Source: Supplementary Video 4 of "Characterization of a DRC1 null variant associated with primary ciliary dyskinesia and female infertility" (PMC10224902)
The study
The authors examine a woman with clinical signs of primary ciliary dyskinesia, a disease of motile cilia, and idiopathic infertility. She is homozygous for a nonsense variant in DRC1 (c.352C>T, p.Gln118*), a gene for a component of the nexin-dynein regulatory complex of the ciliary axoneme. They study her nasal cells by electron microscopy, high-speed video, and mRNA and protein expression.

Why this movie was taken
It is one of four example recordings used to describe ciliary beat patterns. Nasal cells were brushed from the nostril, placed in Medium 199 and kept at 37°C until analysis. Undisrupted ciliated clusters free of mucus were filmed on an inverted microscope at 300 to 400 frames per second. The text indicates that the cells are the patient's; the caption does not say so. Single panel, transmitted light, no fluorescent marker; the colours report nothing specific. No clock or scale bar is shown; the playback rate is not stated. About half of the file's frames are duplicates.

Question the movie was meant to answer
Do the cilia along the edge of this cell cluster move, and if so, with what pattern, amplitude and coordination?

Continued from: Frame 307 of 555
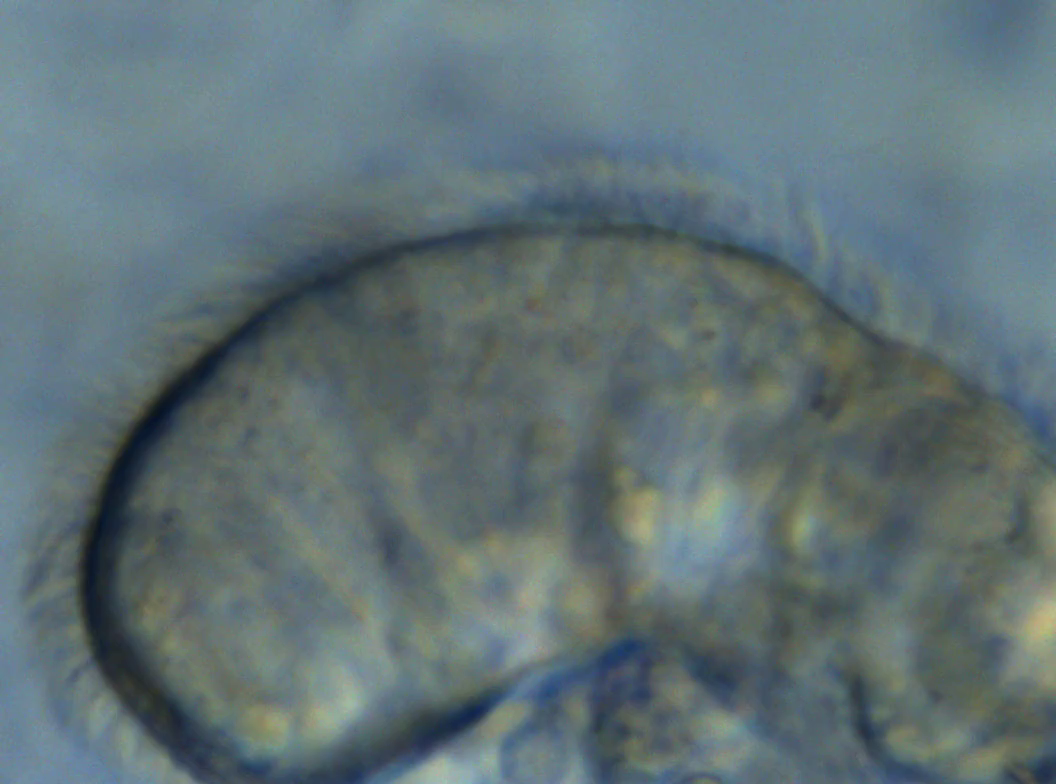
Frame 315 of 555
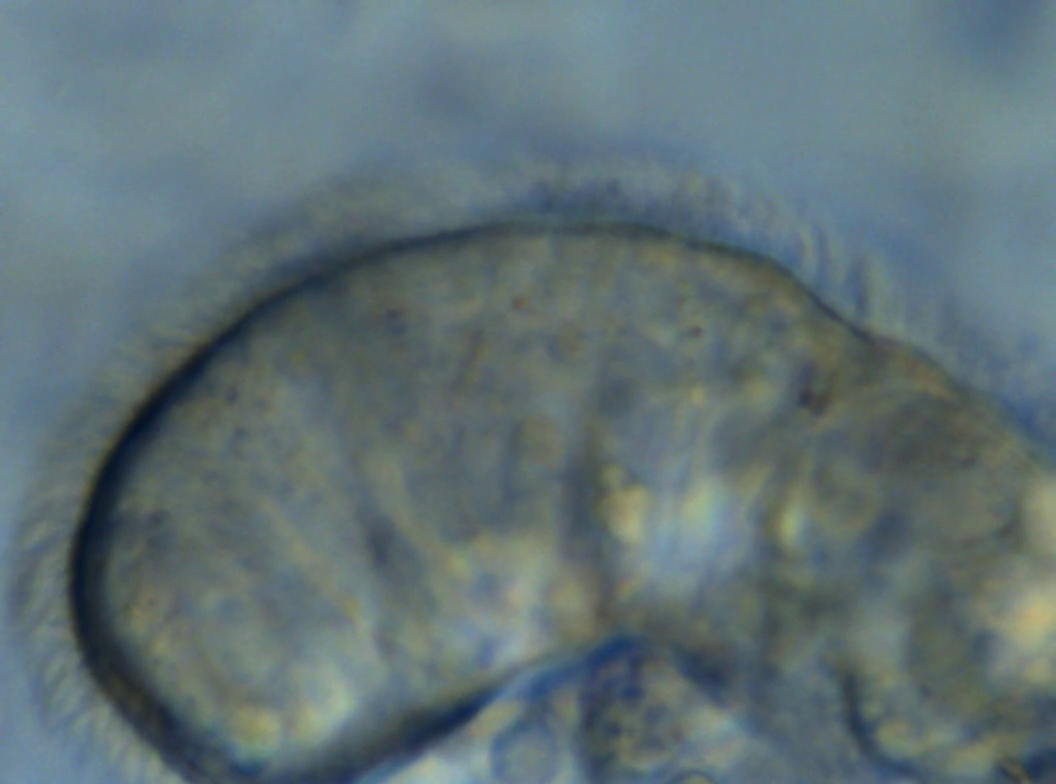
The cilia repeat their beat several times here, and the cells that anchor them rock to a similar rhythm. Whenever the cluster recoils from its rounded end, the shoulder cilia tend to lie in a flattened, darker fringe; as it moves back, they stand out as a fuller, finer one. This recurrence supports the idea that the cilia rock their own base, although vibration shifting both position and focus could contribute. The spacing may be aliased by missing frames, so it gives no beat frequency.

At the rounded end, the steep, uneven shafts pass through several slants to form an orderly, closely spaced row just as the cluster sits farthest out. My last note's pairing of that position with a loose fringe therefore does not hold consistently; the shoulder tracks the rocking better. In the dip, splayed shafts sink, rise and gather into short, aligned tufts.

Dynein reversal thus looks cyclic and locally coordinated, but the shafts' curvature, where DRC1 loss might show, remains unresolved.

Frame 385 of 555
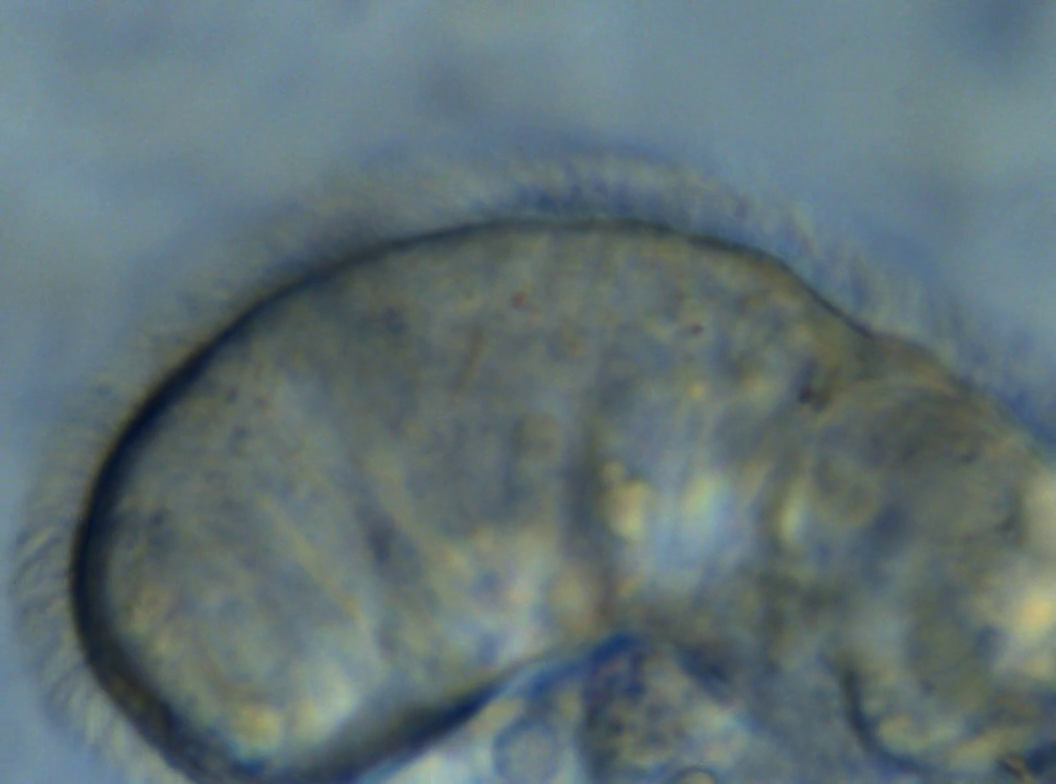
The cilia keep beating around the whole border while the cells beneath them go on rocking by roughly a tenth of a cilium length per cycle. The cells end near where they began only because the rocking returns them there. A shared shift cannot change shaft angles differently along the border, so the postures come from the axonemes. At the rounded end, the orderly row breaks into coarse, uneven shafts, softens into a looser fringe, then becomes distinct slanted shafts again. Several of these now look gently arched rather than straight. This suggests that sliding is being converted into a bend along the shaft, as nexin-dynein links normally help it to be, although overlapping, slightly defocused cilia could mimic a curve. It therefore does not exclude stiffness from DRC1 loss.

In the dip, the aligned tufts spread, sink into an indistinct fringe, rise as separate shafts, then settle into a finer slanted row. The fringe over the top meanwhile changes from patchy to fuller and more even. Neighbours thus keep regaining local alignment, but no wave can be traced between regions at this sampling.

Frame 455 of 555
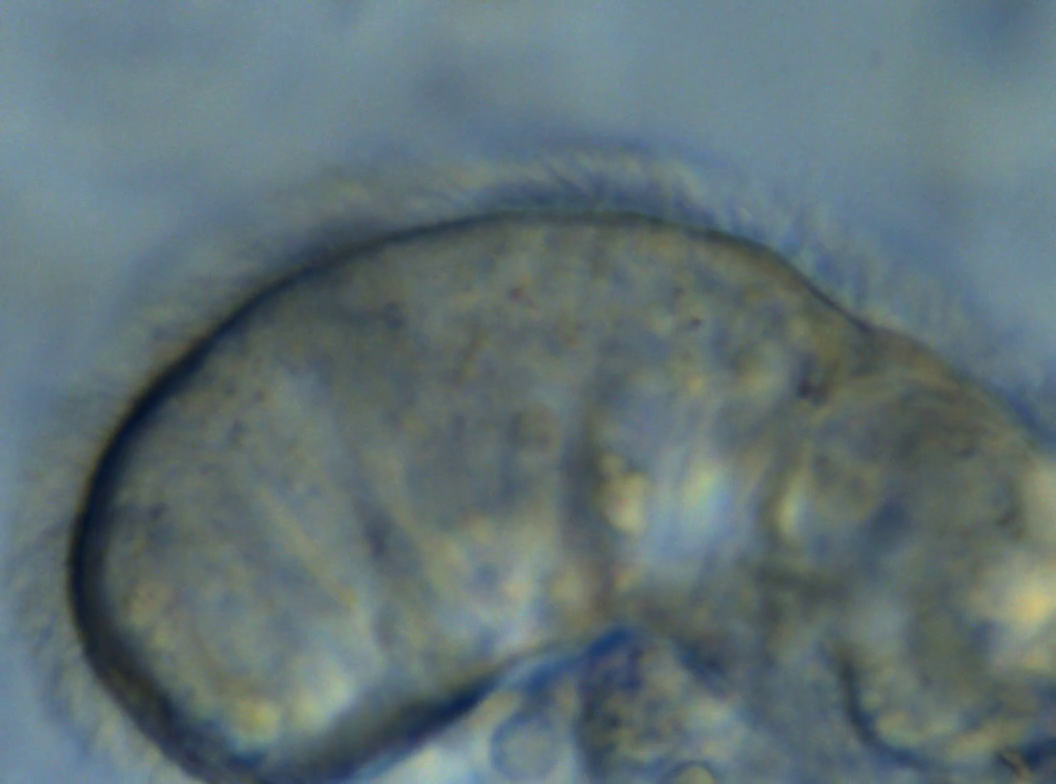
The cilia keep cycling, and neighbours over the top of the cluster now line up most clearly: their patchy fringe becomes a sheaf of oblique shafts with the tips leaning toward the rounded end. A shared lean suggests that neighbouring cilia swing in similar planes, as they do when their basal bodies, which set beat direction, are aligned within the apical surface. Basal bodies are not visible here, so that remains a guess, but DRC1 acts in the axoneme and its loss need not disturb them.

At the rounded end, distinct shafts become coarser and stand farther out, return to a steep slant, then alternate between finer and coarser fringes before softening. Some look arched again when they stand out, modestly supporting the earlier hint of bending, though overlap could still mimic it. In the dip, cilia rise into tall, nearly parallel shafts, then splay.

The cells keep their small side-to-side rocking, but near the end of this stretch the cluster also begins wider swings toward and away from its top fringe, up to about a quarter of a cilium length. Such shared motion cannot produce the different shaft angles; stiffness remains unresolved.

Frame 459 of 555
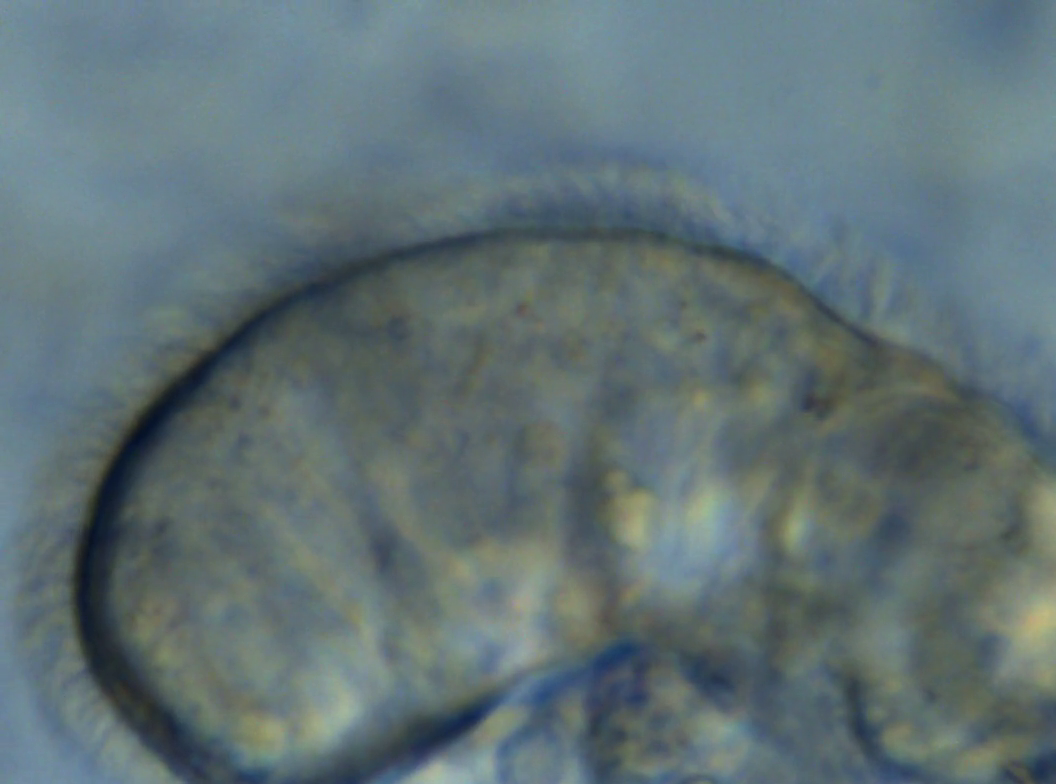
The cilia continue their beat while the cells beneath them move as one body. The oblique sheaf over the top of the cluster gives way to a more even, upright fringe. At the rounded end, the softened fringe resolves into fine, closely spaced slanted shafts, and in the dip several shafts stand apart and splay. A rigid shift could not make shafts change angle differently in each region, so the dyneins must be producing these postures.

The cluster sinks steadily away from its top fringe by about a fifth of a cilium length, carrying the attached material beneath it, while rocking along its long axis and ending recoiled from its rounded end. The descent starts from the high point of the swings that began just before, so it is probably one more to-and-fro movement rather than settling. Ciliary thrust acts mostly along the surface, so fluid motion, vibration or elastic recoil may drive it. The recoiled cells now carry fine, outstanding shoulder cilia, an exception to the usual flattened fringe at recoil, so that pairing is loose rather than strict. Shaft bending remains unresolved.

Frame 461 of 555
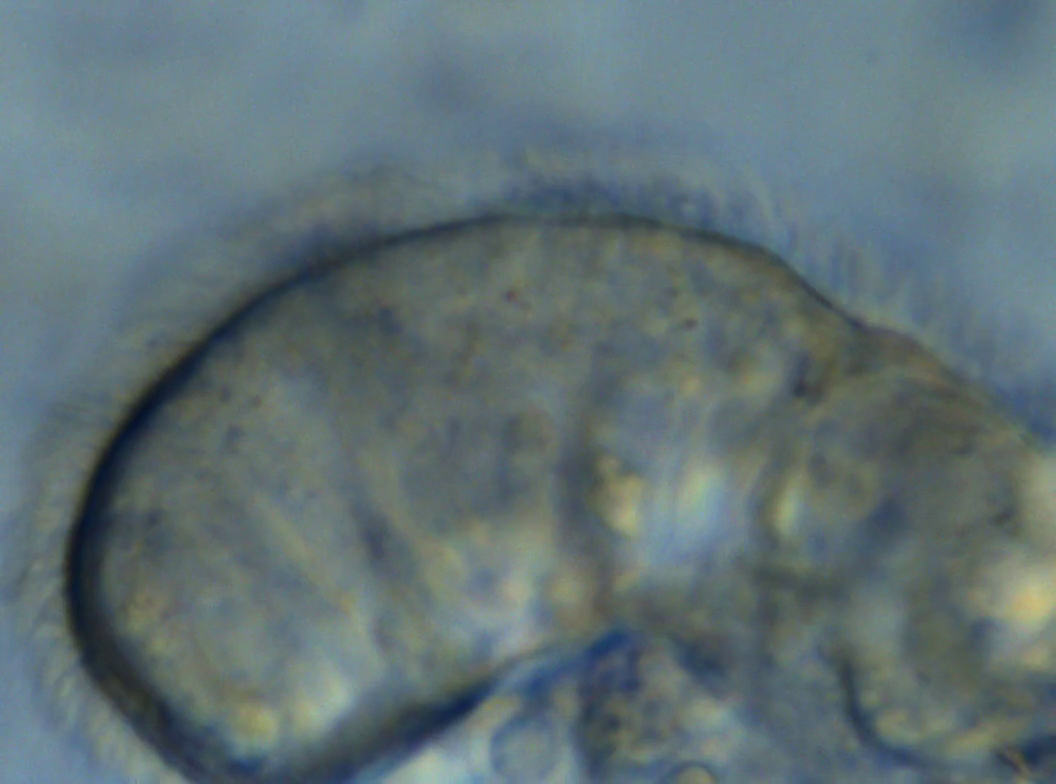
The cilia keep changing posture from one recorded moment to the next, each region in its own way, so dynein-driven bending or pivoting continues while the cells move beneath it. At the rounded end, fine slanted shafts become coarser and steeper, then merge into a softer, less resolved fringe. In the dip, the splayed shafts lose their separation and give way to a lower, more parallel row. Over the top, the even fringe becomes patchier, with darker tufts near the cell surface, while the shoulder fringe looks fuller but blurred. Local alignment is therefore still being lost and regained, without a traceable wave.

The cluster and its attached material rise back toward the top fringe over both steps, by about a sixth of a cilium length, then shift toward the rounded end mainly in the second. The rise completes another to-and-fro swing of the cells; vibration, fluid motion or elastic recoil could produce it. Ciliary thrust could contribute, but shaft curvature, and so any effect of DRC1 loss, remains unresolved.

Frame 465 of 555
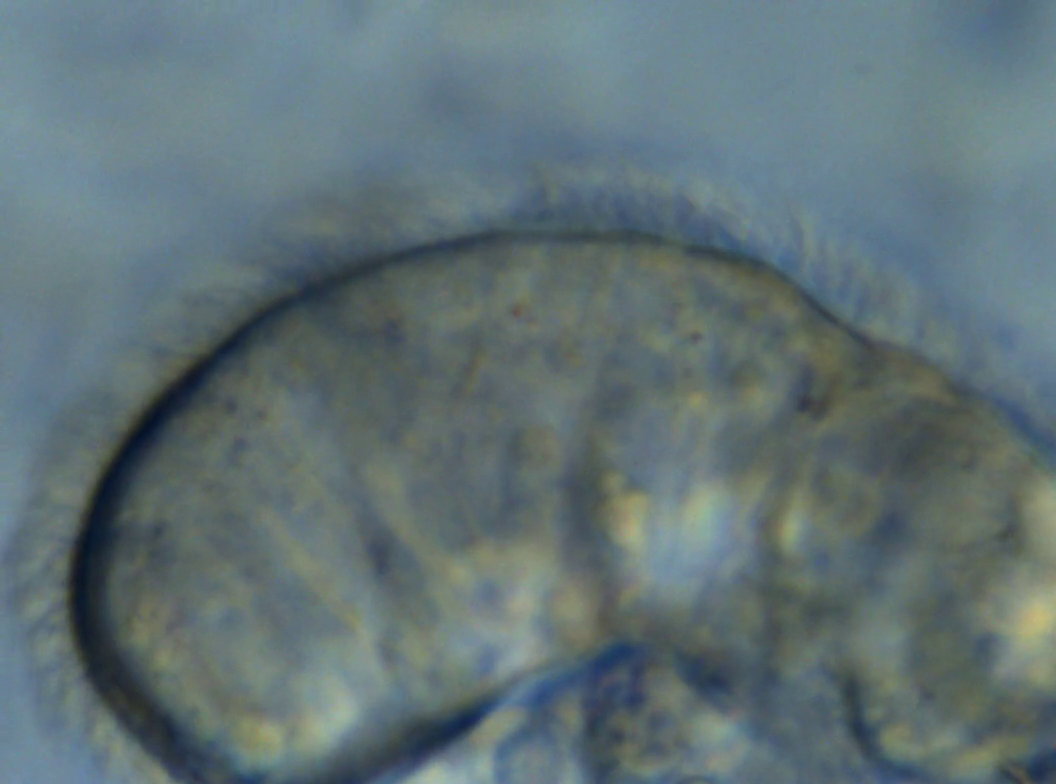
The cilia go through another round of posture change, so dyneins are still being switched on and off in repeated cycles. In the dip, the low row separates into distinct shafts, gathers briefly into splayed tufts, then ends as a taller, nearly parallel set. Over the top, the dark tufts near the cell surface give way to a more even, finely resolved fringe. On the shoulder, the blurred fringe resolves into slanted shafts. Neighbours thus realign in several regions by the end, but no crest passes between them, so this need not mean the regions are coupled.

The cluster and its attached material first recoil slightly from the rounded end, then sink away from the top fringe, mostly in one step. The two low points lie about six frames apart, whereas a side-to-side rock takes only three or four. The vertical swing therefore seems slower than the rocking, and one push per ciliary beat would not explain it, although such sparse sampling could alias either rhythm. The fixed cell outline means the posture changes belong to the cilia, though some sharpening could reflect refocusing. Bending along the shafts, and hence DRC1's effect, remains unresolved.

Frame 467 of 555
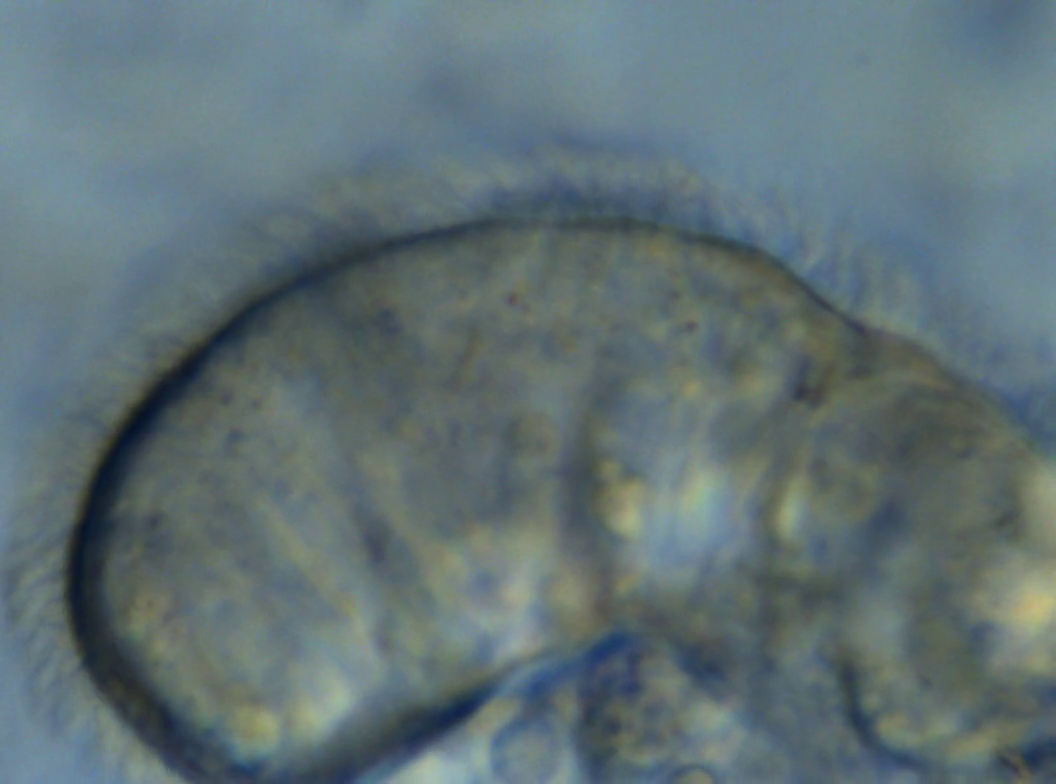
The cilia and the cells that anchor them now repeat a combination seen just before. The cluster rises toward its top fringe over both steps and shifts toward the rounded end mainly in the second, as in its previous rise six frames earlier. The fringe over the top again darkens near the cell surface, while the shoulder's slanted shafts again merge into a fuller, blurred fringe. This fits a regular swing of the whole cluster. Cilia posture could follow that swing, or the swing could carry the fringe through focus, so the repetition does not show that ciliary thrust drives it.

The dip does not follow that pattern. Its tall, parallel cilia become low and indistinct, then stand up as separate, splayed shafts, whereas they lay lower and more parallel at the last rise. Dyneins there are probably at a different point in their switching cycle, so any link between beat and cell movement is not shared by every region. At the rounded end, the soft fringe resolves into coarse, then finer slanted shafts, but curvature and any effect of DRC1 loss remain unresolved.

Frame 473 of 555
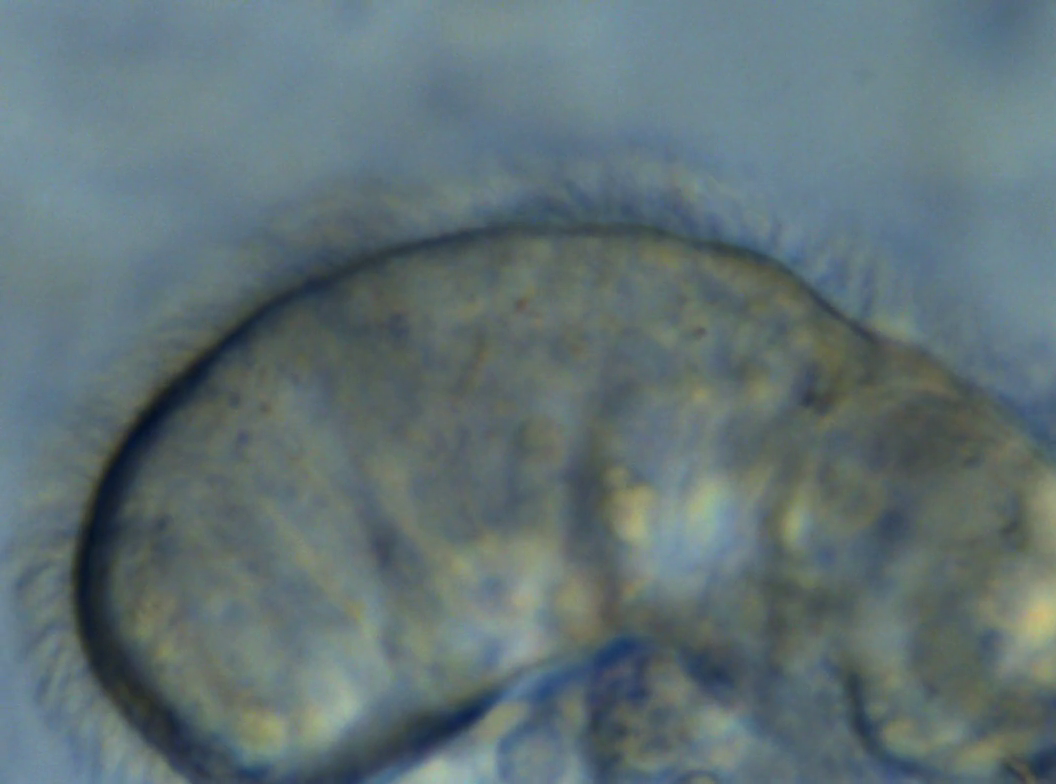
The cilia keep cycling, and the rounded end again hints that their axonemes bend as well as pivot: its fine, slanted shafts give way to coarser, well-separated ones, several of them gently arched. Nexin-dynein links normally help convert doublet sliding into such curves, so some conversion may persist despite DRC1 loss; overlapping shafts could still mimic it. Over the top, the cilia dark near the cell surface become a looser oblique row, while those in the dip keep changing their spread and end as distinct, more nearly parallel shafts. Neighbours regain local alignment, with no traceable wave.

The cells first rise, then sink, with a small rebound at the end. They recoil from the rounded end, move back toward it during the sinking, then recoil again. Sinking can thus accompany movement toward the rounded end, because the vertical swing takes six or seven frames and the side-to-side rock only three or four. The slower swing need not come from the cilia; vibration or fluid motion remains plausible. The side-to-side rocking, which shared the ciliary rhythm while frames were closely spaced, could still be ciliary.

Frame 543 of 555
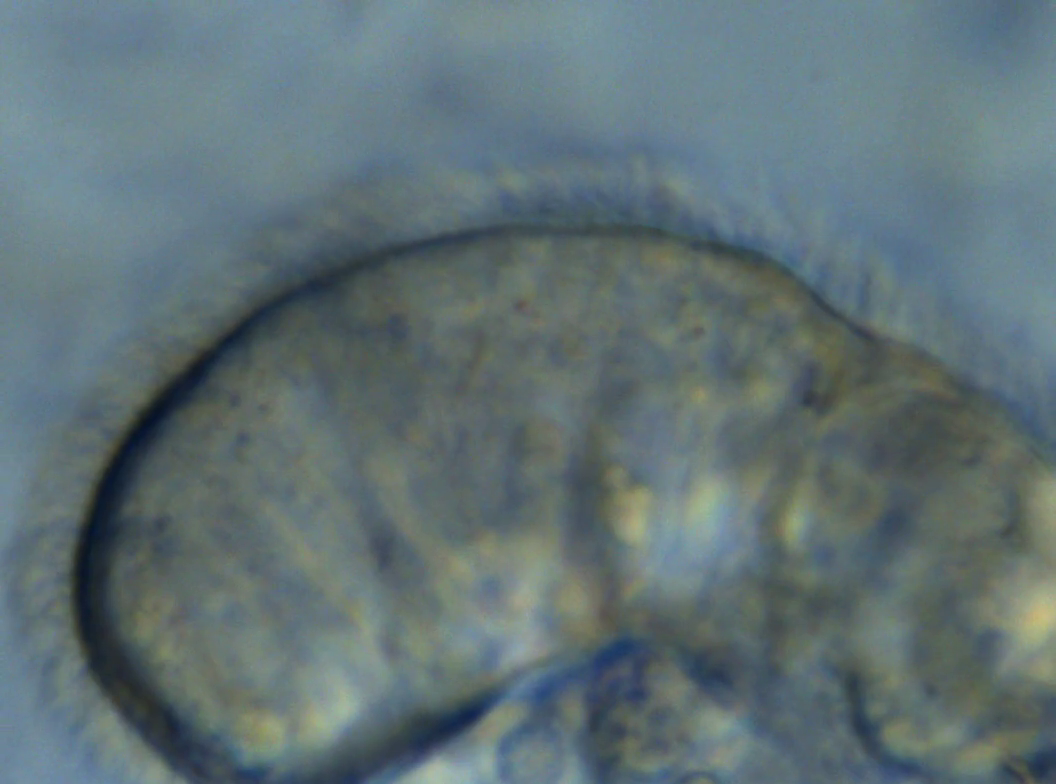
The cilia are still beating near the end of the recording, with no region stalled, so their axonemes continue to turn ATP use into reversing movement. At the rounded end, coarse, arched shafts loosen into a mixed fringe, stand out again as slanted shafts, then form a finer, softer and more even row. In the dip, separate shafts become less distinct, return as long, slanted ones that gather into tall tufts, sink low, then rise as fine, nearly parallel shafts. Both regions end more even, but they change differently along the way, so local alignment still does not establish a wave linking them.

The cells keep rocking by roughly a tenth of a cilium length per cycle and lean away from their rounded end around frame 500 before finishing almost where they began, with outline and internal boundaries unchanged. Shared movement of this kind cannot tilt shafts differently in each region. The cilia here are clearly motile, with visible swings, so if DRC1 is absent, its loss has not caused general immotility. A subtly stiff stroke remains possible, because sparse moments and blurred shafts hide the full bend.

